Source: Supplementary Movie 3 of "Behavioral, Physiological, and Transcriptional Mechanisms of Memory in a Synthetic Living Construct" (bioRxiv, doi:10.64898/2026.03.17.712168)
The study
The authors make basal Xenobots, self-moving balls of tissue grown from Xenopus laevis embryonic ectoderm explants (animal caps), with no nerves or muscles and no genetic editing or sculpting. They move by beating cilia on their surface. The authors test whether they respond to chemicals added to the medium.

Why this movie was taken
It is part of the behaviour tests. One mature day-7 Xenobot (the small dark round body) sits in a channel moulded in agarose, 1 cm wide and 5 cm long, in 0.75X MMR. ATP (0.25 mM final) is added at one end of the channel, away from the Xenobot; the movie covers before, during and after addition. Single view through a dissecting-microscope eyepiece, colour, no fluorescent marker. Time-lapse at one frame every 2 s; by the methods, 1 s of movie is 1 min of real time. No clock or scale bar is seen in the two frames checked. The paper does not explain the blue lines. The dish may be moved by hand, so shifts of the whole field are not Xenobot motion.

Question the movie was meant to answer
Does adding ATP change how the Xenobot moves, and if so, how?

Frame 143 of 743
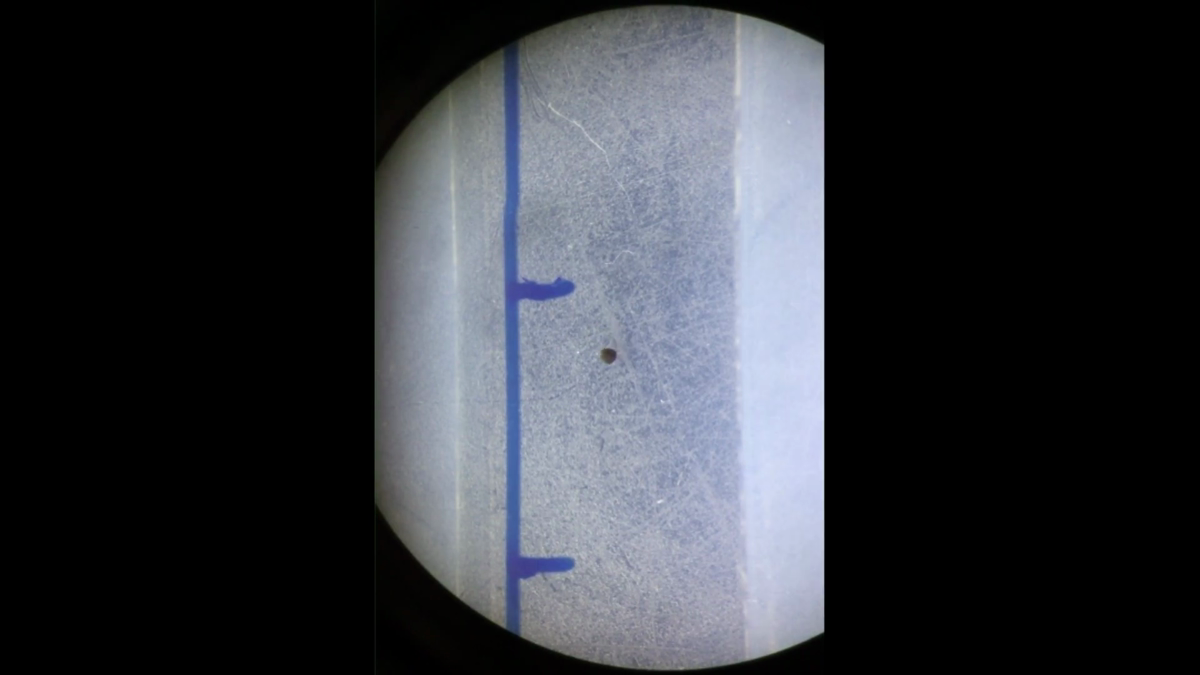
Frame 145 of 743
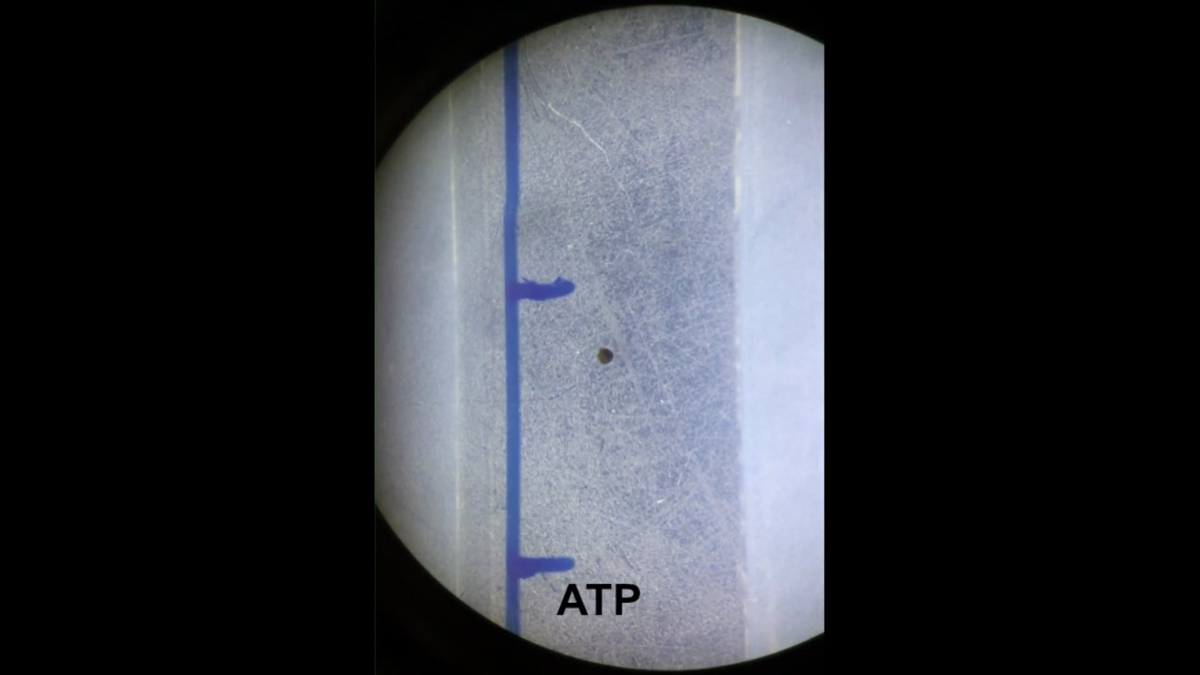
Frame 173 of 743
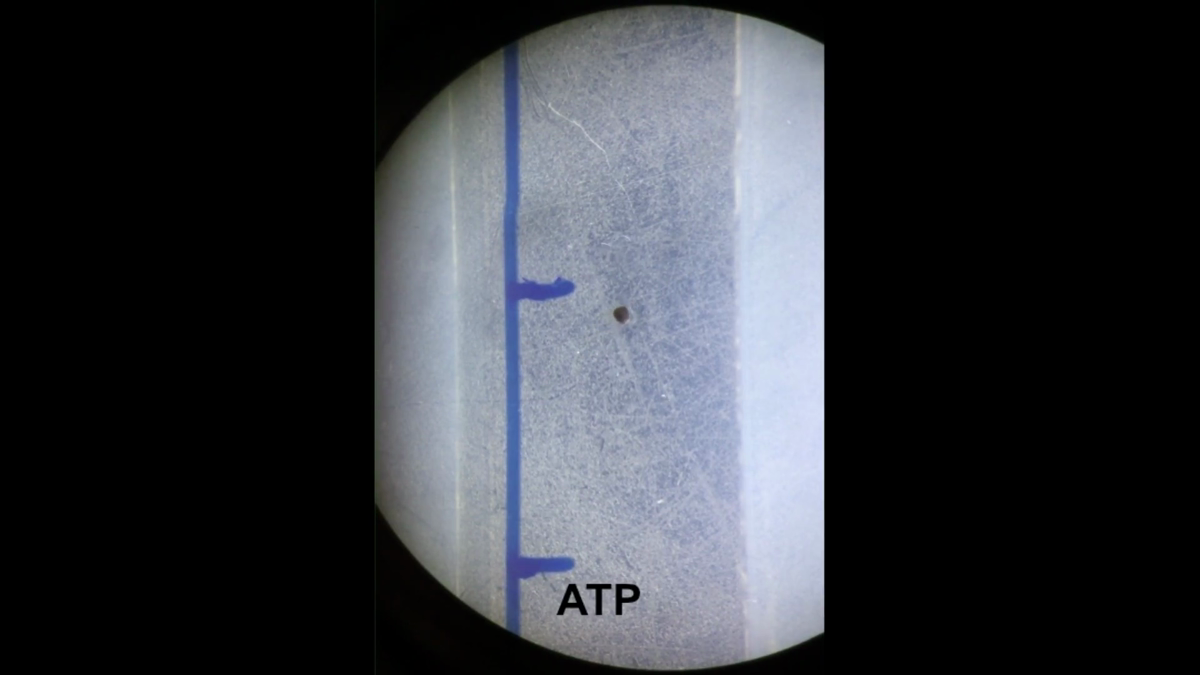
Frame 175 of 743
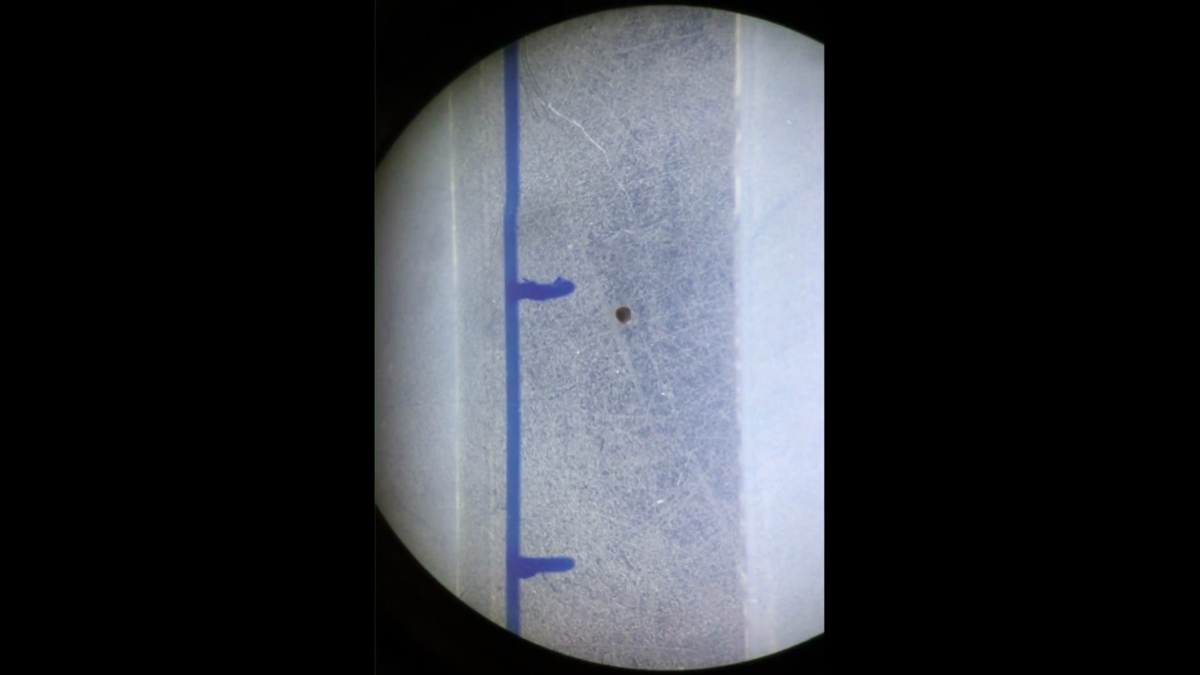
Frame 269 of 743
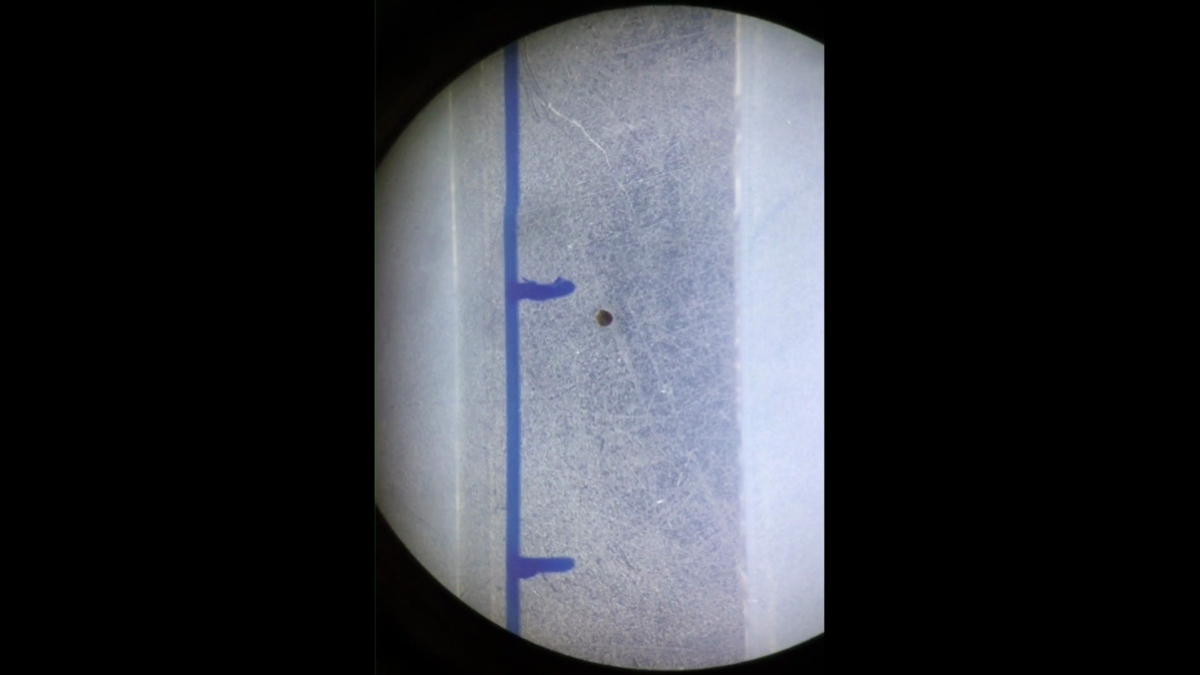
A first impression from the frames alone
Abrupt, switch-like stop after a rally to full pace, rather than gradual fading. Seen: after slowing and distorting its loop, the body regains baseline turning (about 5-6 degrees per second) and pace (up to about 40 µm/s, frames 183-191), then falls to a creep within about 10 s and does not move again until the shake. Known: a body this small hardly coasts, so its thrust was lost or resisted within seconds. Inference: a threshold event, such as a tissue-wide calcium or coordination switch, a burst of mucus or a sudden floor contact, fits better than dose-proportional slowing or exhaustion. The rally could mean two exposures, a brief excitation before the stop, or simply release from the addition current.

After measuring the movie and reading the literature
Xenobot's ATP stop is abrupt; rally mostly current
In the one Xenobot filmed, swimming went from full pace to almost nothing within about 8 seconds some 100 seconds after ATP was added, but the slow-down and "rally" just before are mostly explained by a water current that also moved nearby debris; what caused the stop is untested.

Several needed tests cannot be run on this material: there is no ATP-free vehicle movie, no second filmed ATP stop, and no way to see when ATP reached the body. What follows describes one stop in one Xenobot.

Seen. Before ATP the body circled steadily at about 41 µm/s. I tracked orientation as well as position; on held-out baseline frames orientation predicted heading to about 4 degrees. In 67 baseline steps speed stayed at 0.77-1.15 of the orientation-based prediction. After addition it fell to about 0.5, returned to 1.1, then ran 1.10, 0.65, 0.08 over the steps to frame 197. Spin collapsed at the same time. The body crept for about 8 s while turning back 15-22 degrees, then stayed fixed to under half a pixel until the shake.

The rally is mostly not behaviour. After addition, debris that had been still moved up-channel. The Xenobot's unexplained velocity pointed the same way and kept its laboratory direction while the body turned 176 degrees; adding a constant current fits three times better than weaker drive alone or an altered body-fixed thrust. The filament agrees (r = 0.85, lagging a step or two). One nearer speck does not (r = -0.25), so debris support is one of two. The rally never exceeded baseline speed. A drop in spin to about half and drive to about three-quarters at frames 159-177 is left over, and could be an early ATP effect or shear.

The stop is sharp. With current allowed for, drive was 0.96-0.98 just before it. Gradual exhaustion does not fit. I infer thrust loss first and grounding second, because creep preceded rigidity and the shaken body only drifted, with a 75 s decay, without circling. That test came about 15 minutes later, so an initial catch on the floor remains a serious rival.

Cause is untested. A sharp ATP front would look the same as a threshold. In Movie 20, calcium in another, confined Xenobot rose patchily over minutes under ATP and fell by about 6 minutes, which speaks against a seconds-long tissue flash. Movie 2, with food colour, showed no stop.

The paper reports the stop but only as rotations before and after. Some of its nine Xenobots merely slowed, and peak flow in Fig 3H fell only partly; both speak against a universal switch. It gives no time course and does not mention the current. Sudden body-wide ciliary arrests are known in annelid larvae under nervous control. New here are a single time course and a caution about the current.

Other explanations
1. Sudden floor contact or catching, thrust intact at first, lost later. For: body fixed while a filament about 5 mm away moved on; nearby speck settled at about 191-195; 15-22 deg back-rotation could be recoil. Against: creep before rigidity; no circling once shaken free. About 35%.
2. Graded cell response to a sharp ATP front, so the abruptness is delivery rather than a threshold. ATP arrival is invisible, so not excluded; compatible with B. About 35-40%.
3. Fast tissue-wide calcium switch. Movie 20 (1 different, confined Xenobot) speaks against a flash of seconds: calcium rises patchily, with a subset bright at 1:27 and most of the tissue at 2:33, and is back near start by about 6 min on the panel clock, while this stop lasts over 15 min. Imaging every 10 s cannot exclude a local trigger. Under 15%.
4. Mucus burst: none visible at this resolution; untested.
5. Excitation or two exposures before the stop: brightness dips at 141-145 and 161-173 suggest repeated handling, but the rally does not exceed baseline. Under 10%.
6. Exhaustion or gradual fade: against it, drive about 0.97 and spin about 1.1 just before the halt. The earlier partial spin loss had recovered.
7. Tracking, splice or freeze: rejected.

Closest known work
Nearest: the source preprint (opened), same movie and same end state. Left as new: the time course in 1 Xenobot (near-normal drive until 1-2 steps before the halt) and the current that mimics a rally. PMC5531833 (opened passages): whole-body ciliary arrests in Platynereis; also sudden and body-wide, but neuronal, spontaneous and repeated. PMC12015265 (opened passages): basal Xenobots alter motion under 300 Hz vibration; different stimulus, no ATP stop in passages read. Abstract only: PMC13245902, light-off ciliary arrest in coral larvae; PMC11514049, tadpole-skin mucin. Refs 105 and 161 of the preprint (ATP on cilia) not opened.

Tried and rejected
Freeze, splice or duplicates. Field drift: 0.0 px in the window. Template bias: pairwise registration gives the same spin dip, recovery and reversal, with 15 rather than 22 deg. Orbit-phase rhythm alone: speed 0.47-0.56 of phase-matched prediction at 175-183. Weaker drive alone, or altered body-fixed thrust, as cause of the dip: fit about 3 times worse than current. The 189-195 window gave drive 0.89, below baseline, because it includes the step ending 195; without it 0.98. Movie 2 threshold tracking lost 30% of frames, redone; dye-front positions after frame 261 unreliable and unused. Apparent debris tracks after the shake sit beside the body and may be subtraction artefacts; unused. Six literature searches found no ATP-arrested Xenobot.

